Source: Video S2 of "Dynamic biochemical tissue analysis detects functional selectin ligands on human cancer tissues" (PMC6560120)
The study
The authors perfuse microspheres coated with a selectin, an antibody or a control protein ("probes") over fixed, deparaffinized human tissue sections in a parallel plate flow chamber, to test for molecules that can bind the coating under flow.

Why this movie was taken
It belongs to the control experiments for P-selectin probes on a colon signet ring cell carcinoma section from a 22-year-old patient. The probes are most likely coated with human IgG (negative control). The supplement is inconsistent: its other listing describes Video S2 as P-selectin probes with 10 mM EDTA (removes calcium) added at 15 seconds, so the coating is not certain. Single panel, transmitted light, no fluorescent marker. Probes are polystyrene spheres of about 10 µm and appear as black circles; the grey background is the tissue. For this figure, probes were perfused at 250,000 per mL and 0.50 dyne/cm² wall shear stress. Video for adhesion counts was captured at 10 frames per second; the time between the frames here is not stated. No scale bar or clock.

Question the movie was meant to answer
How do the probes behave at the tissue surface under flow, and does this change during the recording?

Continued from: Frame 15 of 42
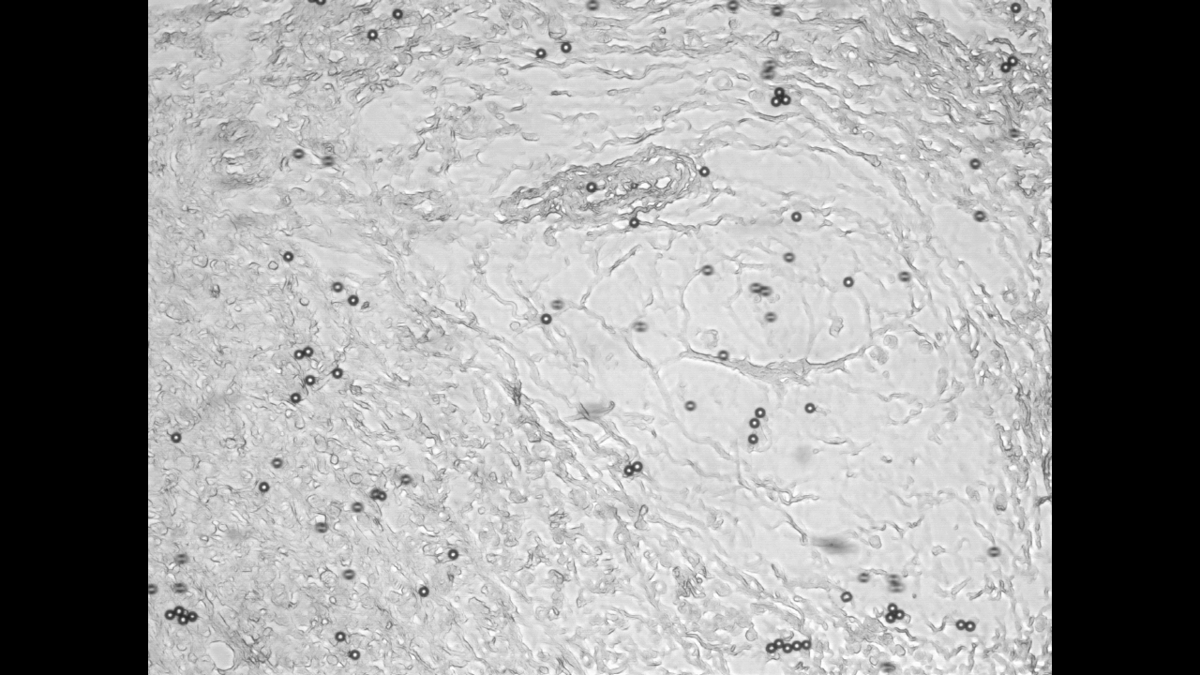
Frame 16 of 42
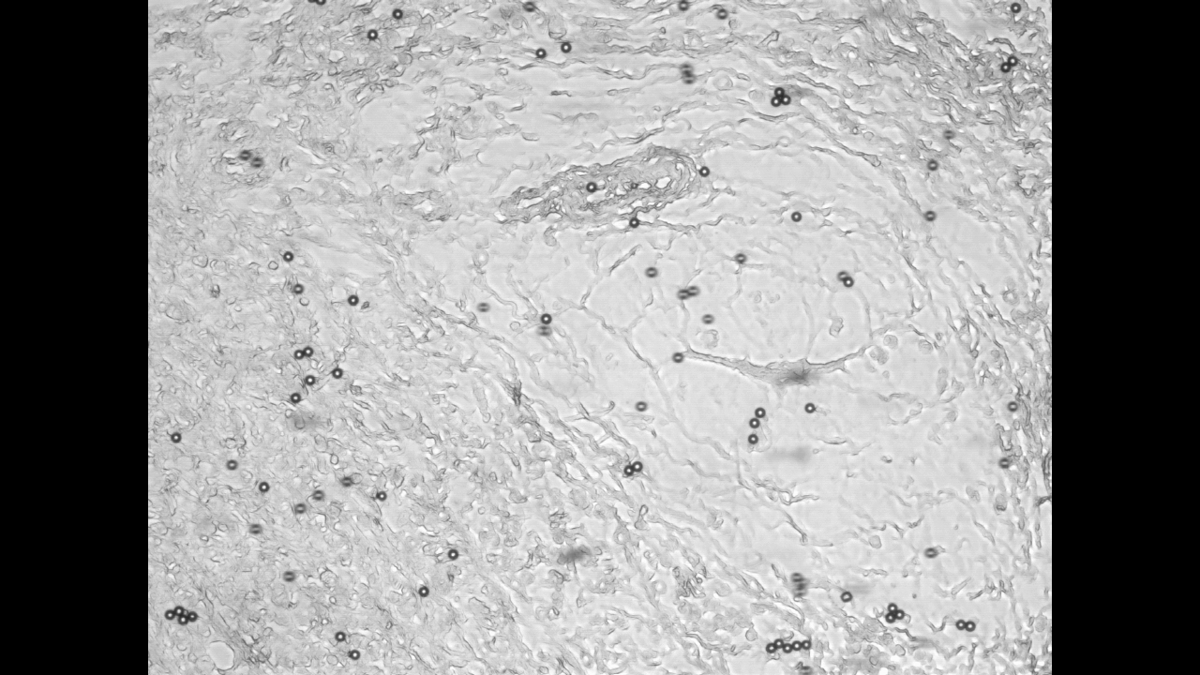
The tissue again lets both tested contacts go. The probe at the single held bead in the lower stroma is now about 5 to 6 bead diameters beyond it, and the one at the stromal margin about 7; both held beads stayed put. Another fast traveller now lies beside the margin bead, and a slower one touches the isolated held bead among the septa. Neither counts as capture yet.

The bead skimming the thick septum has reached its downstream end, still moving about 4 diameters, so this fibrous strand neither snags nor visibly brakes it.

Moving probes also meet by speed alone: near the outflow edge a clump covering about 9 diameters seems to have caught a single bead covering about 6, probably a chance overlap. A travelling pair among the septa reversed its tilt while advancing about 7, consistent with tumbling.

The arrested beads remain and flow looks steady. Holding without new capture or EDTA-like release still favours nonspecific adhesion, without identifying the coating.

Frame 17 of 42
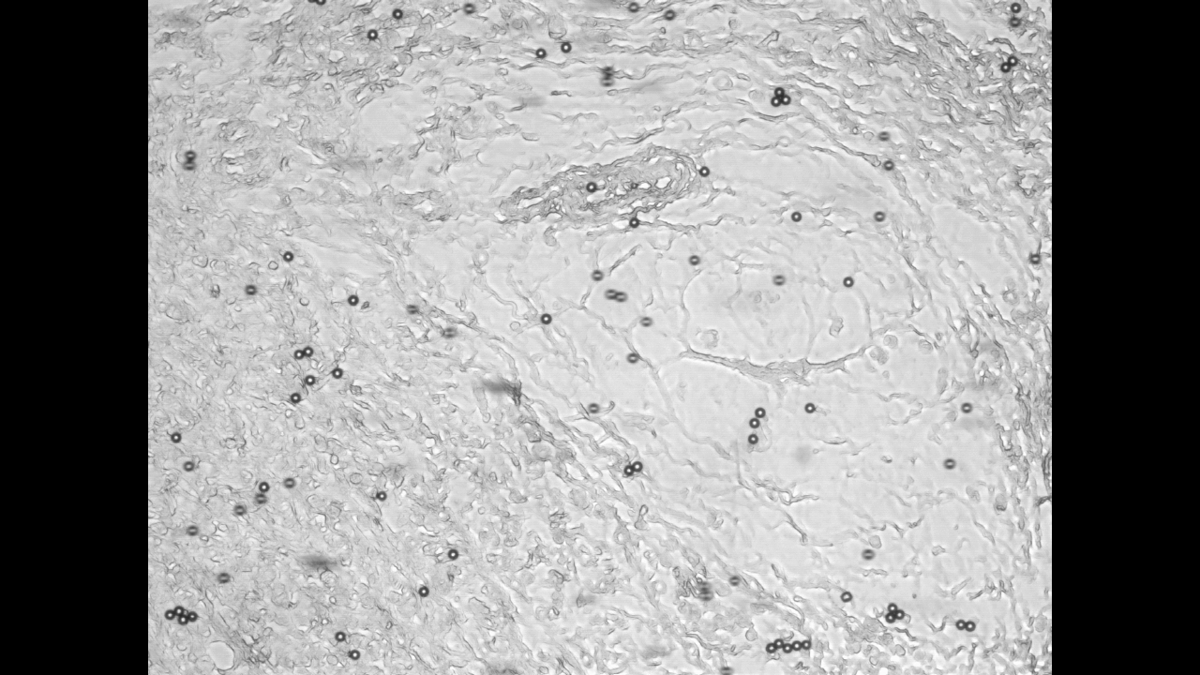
The surface lets go of both contacts flagged last time, so the held beads still do not recruit passing ones. The fast traveller at the stromal margin is now about 9 bead diameters downstream and the one beside the isolated bead among the septa about 6; both held beads stayed. The probe at the end of the thick septum also slid off without snagging, keeping its 4-diameter pace.

A three-bead group at the lower stromal margin has split, its pair advancing about 9 diameters and its single bead about 6: a chance overlap, not adhesion between beads. The two beads near the outflow edge still touch but have gone from oblique to upright, which could be a tumbling pair or one bead catching another.

New contacts at a held bead in the left stroma and one by the inflow edge are untested. With no release, slowing of flow or visible rolling, nothing yet resembles an EDTA response.

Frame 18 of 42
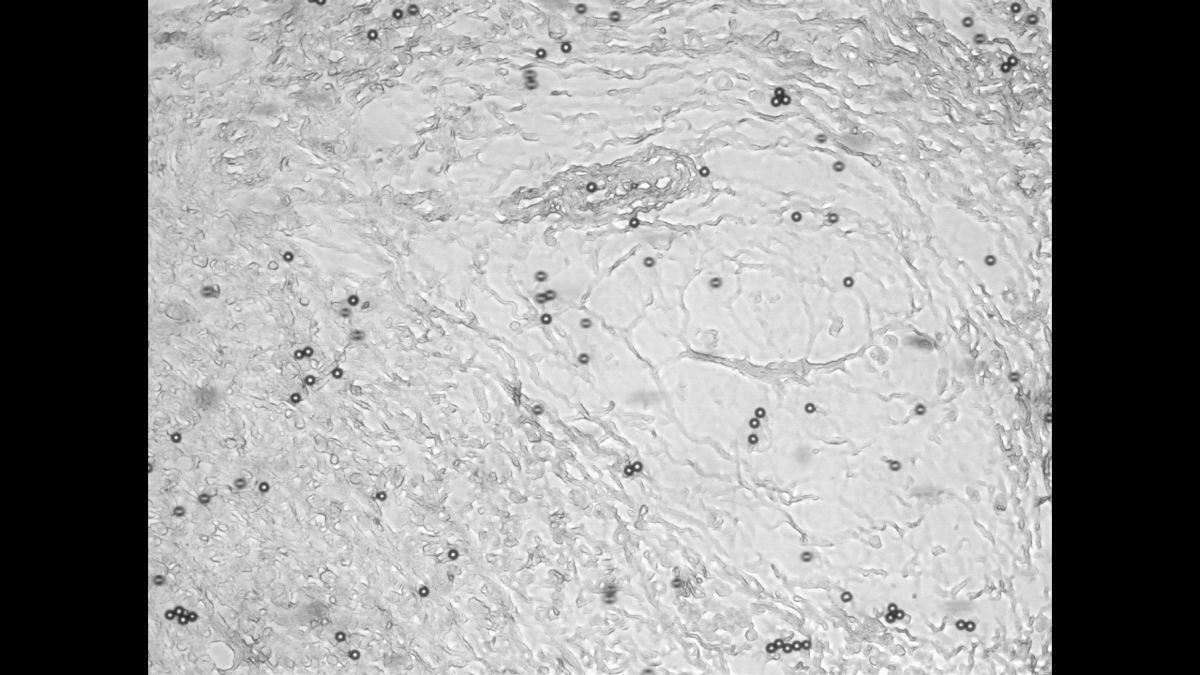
The tissue again releases both pending contacts. The probe that touched the held bead in the left stroma has moved on by 5 to 6 bead diameters, and the one by the inflow edge by 4 to 5. Neither held bead shifted, and the other arrested beads I can follow remain.

The pair among the septa again changed its tilt while advancing about 7 diameters and gaining on a single bead that covered 5 to 6. Repeated reorientation fits two joined beads tumbling in the shear. The two touching beads near the outflow edge have left the field, so whether they were joined stays unresolved.

A probe at a curled fibre crossed into the fibrous stromal margin without stopping, moving about as far as singles over the pale area, so neither the fibre nor the denser matrix visibly captures it. New contacts at a left stromal bead and one near the upper edge remain untested. Over the whole recording so far the travellers have slowed together, by about a tenth, over the whole field; a shared drift points to pump flow or frame timing rather than bonding, and no held bead has been released as EDTA would require.

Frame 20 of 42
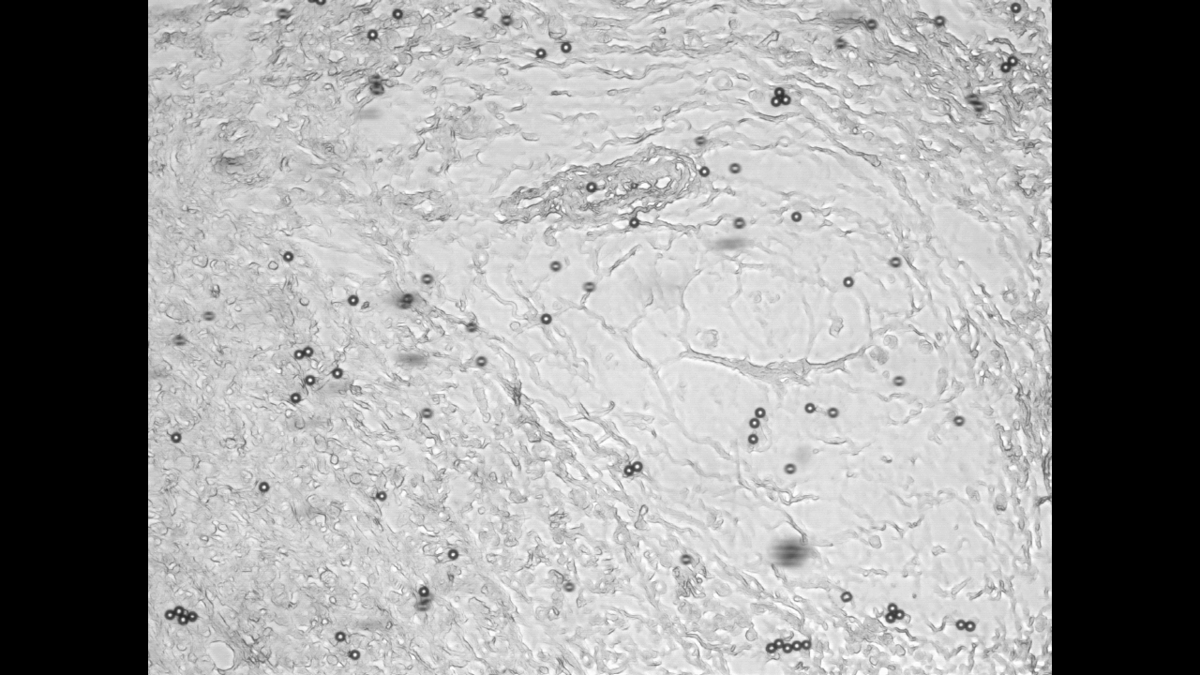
The tissue still catches nothing, and one encounter now shows what a contact amounts to. At the upper rim of the pale area a probe ran almost straight into a held bead, advanced about 4 bead diameters into overlap, stepped slightly aside, then left at 5 to 6. The held bead did not move. This brief lag probably reflects collision or crowding rather than bonding. A probe passing the held bead in the pale area beside the margin kept nearly 6 throughout, and both contacts flagged last time also ended without capture.

A large, defocused object, probably a clump well above the section, has entered from upstream and crossed at least 25 diameters within two frames. Near-surface probes moved roughly 4 to 9 per frame, supporting the idea that height in the flow sets speed.

The arrested beads remain, with no EDTA-like release. A fast clump touching a held lower-stromal bead, and a slow probe nearing the held bead in the pale area, remain untested.

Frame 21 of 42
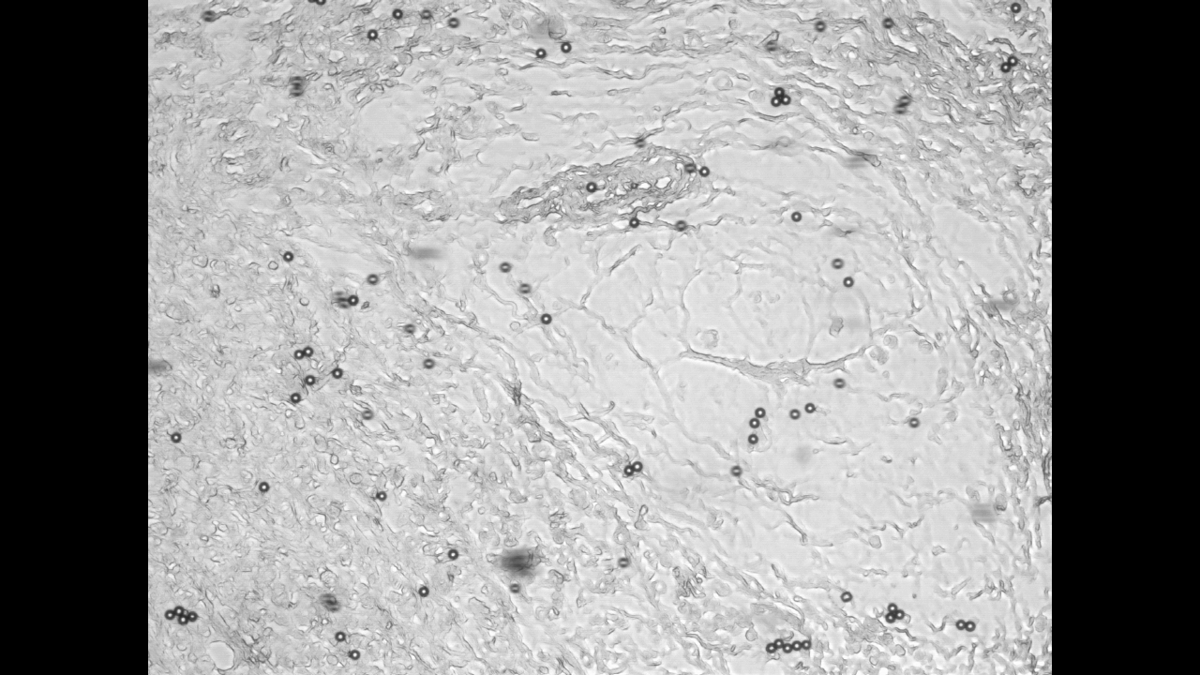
The tissue again lets both pending contacts go. The slow probe slid past the held bead in the pale area and kept its pace of about 4 bead diameters, and the fast clump at the lower-stromal bead is now about 9 diameters beyond it. Neither held bead moved, and I see no release elsewhere. A slow pass is the kinder test of bonding, because it allows a longer contact, so this absence of visible braking argues further against capture by the neighbouring surface. Bonds shorter than a frame could still escape notice.

The large defocused object moved about 27 diameters in this single interval, while in-focus singles covered roughly 4 to 7. That is probably the velocity gradient above the wall, and it shows the flow has not stalled.

The slow probe is now heading for the held column, another probe is nearing a held bead at the upper edge, and a clump touches one in the left stroma. All are untested, and nothing resembles an EDTA response.

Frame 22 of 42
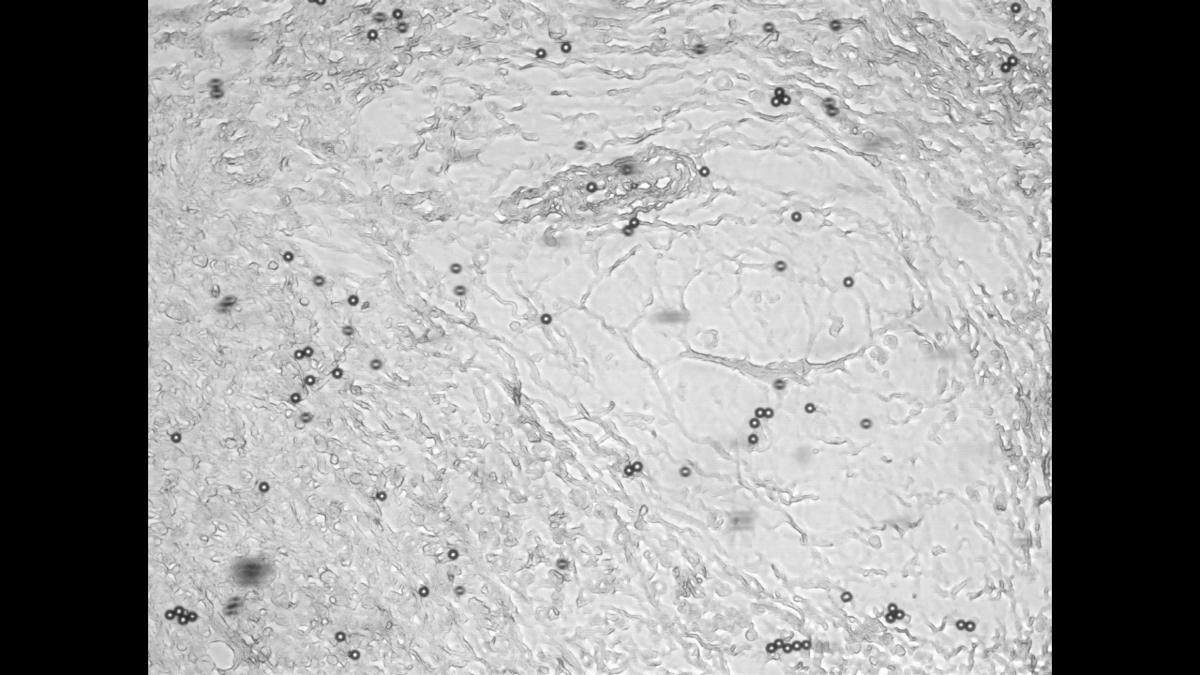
The tissue now offers its best capture candidate so far: the slow probe has reached the upstream side of the held column in the pale area and lies against its top bead. It covered only about 3 bead diameters, less than its earlier pace of about 4, while most other singles moved 5 to 6. A collision with the held bead could explain the lag as well as bonding could, as in the earlier near head-on encounter, so it must stay put to count.

The other pending contacts failed. The probe at the upper edge passed its held bead. The pair in the left stroma, which had been covering 6.5 to 7 diameters, swept 11 to 12 after touching its held bead. A contact that speeds a probe up is the opposite of braking by bonds: the held bead probably deflected the pair upward into faster fluid. Neither held bead moved.

A new probe touches the held bead below the compact structure, and another lies beside the upper-edge bead, both untested. The large defocused object again covered about 27 diameters, so the flow has not stalled, with nothing resembling EDTA-driven release.

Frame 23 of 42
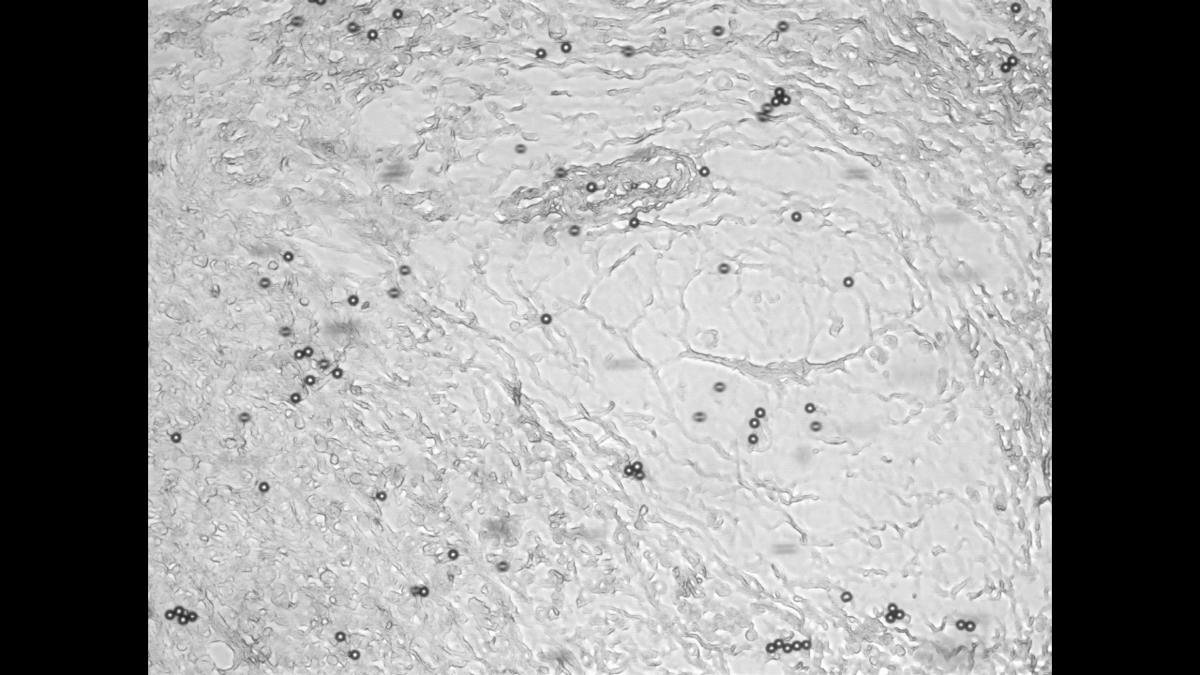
The tissue has lost its best capture candidate: the slow probe at the head of the held column is now about 7 bead diameters downstream, while the column bead it touched stayed put. It was slower on arrival and then faster than its earlier 4-diameter pace, much as the pair in the left stroma sped up after its contact. The simplest explanation is mechanical: it probably bumped the held bead, was pushed up over or around it, and now rides in faster fluid. A short bond that broke cannot be excluded, but is not needed.

The contacts below the compact structure and at the upper edge also ended, both probes moving about 5 diameters. A probe in the lower stroma shows a near head-on encounter too: it now overlaps the downstream side of a held bead, having covered 4 to 5 diameters.

New contacts are a single bead on the upstream side of the stromal margin pair, sharp but untested, and a travelling pair at the held trio in the upper stroma. I see no release among the arrested beads, no further loss of flow and nothing resembling an EDTA response.

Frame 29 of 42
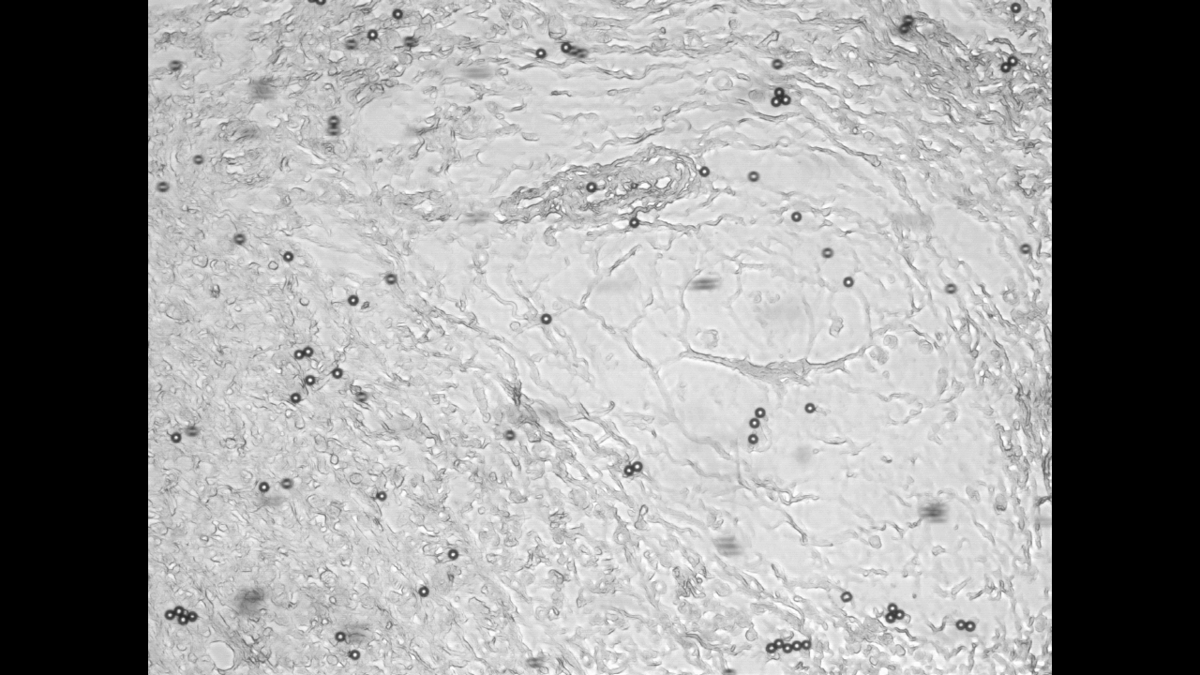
The tissue still captures nothing, and a probe followed over six frame steps shows how little it interacts. Starting among the septa of the pale area, this single bead crossed the stromal margin into the fibrous stroma at about 5.5 bead diameters per frame throughout, also passing near a held bead without visible delay. If surviving ligands were gripping it in either tissue, some braking or stop-and-go would be expected; its steadiness points to unbound skimming, though bonds much shorter than a frame could be missed.

The probe that left the held column did not settle back to its old pace: it crossed into the stroma at 8 to 9 diameters per frame, twice its speed before contact. That fits a bead lifted into faster fluid. A second slow probe slipped past the same column at a steady 4 to 5.

All three contacts left pending failed. The sharp bead at the stromal margin pair moved off by about 5 diameters, the lower-stromal overlap cleared, and the travelling pair left the held trio at about 7 per frame, changing tilt repeatedly while staying together, as two joined beads tumbling would.

All the held beads I can follow remain and flow is no weaker than at the start of this interval, so there is no sign of EDTA-driven release. A fast clump reaching a held bead near the upper edge is untested.

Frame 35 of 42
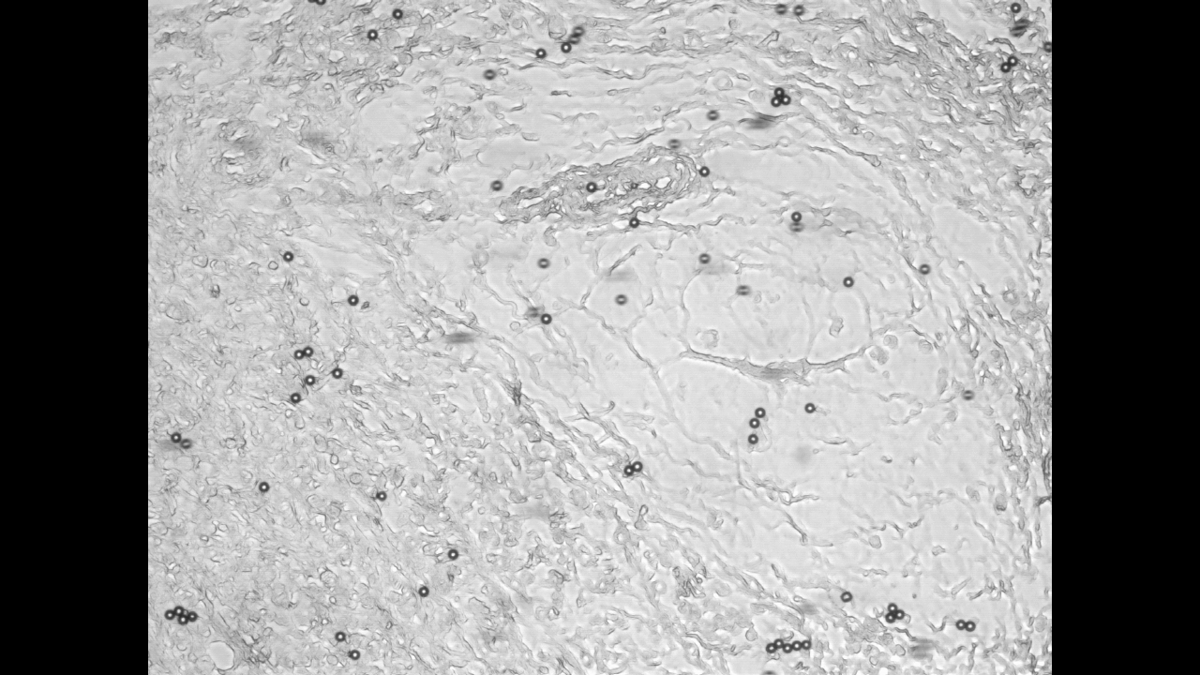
The tissue's compact vessel- or gland-like structure has now had a long slow pass and still captured nothing. One probe met the held bead at its upstream end, crossed its length and passed against the held bead inside it. It moved about 4 bead diameters per frame, slightly less beside the second held bead and about 5 on leaving. That small lag looks like crowding or surface roughness, although a very brief bond could do the same.

A probe in the pale area overlapped a held bead and kept about 5.5 diameters per frame before, during and after, so that contact had no visible grip. The pending clump at the upper edge also left.

A travelling pair crossed the upper stroma at the speed of a single, about 5.5, so clumping alone does not make probes fast; height above the tissue probably matters more. It now touches that same upper-edge bead, and a slower single touches one in the far left stroma, both untested. Travellers as a group have gained about 8 per cent, regaining nearly their speed at the start, so the earlier shared slowing was a reversible drift in flow or frame timing. All the arrested beads I can follow remain, with no EDTA-like release.

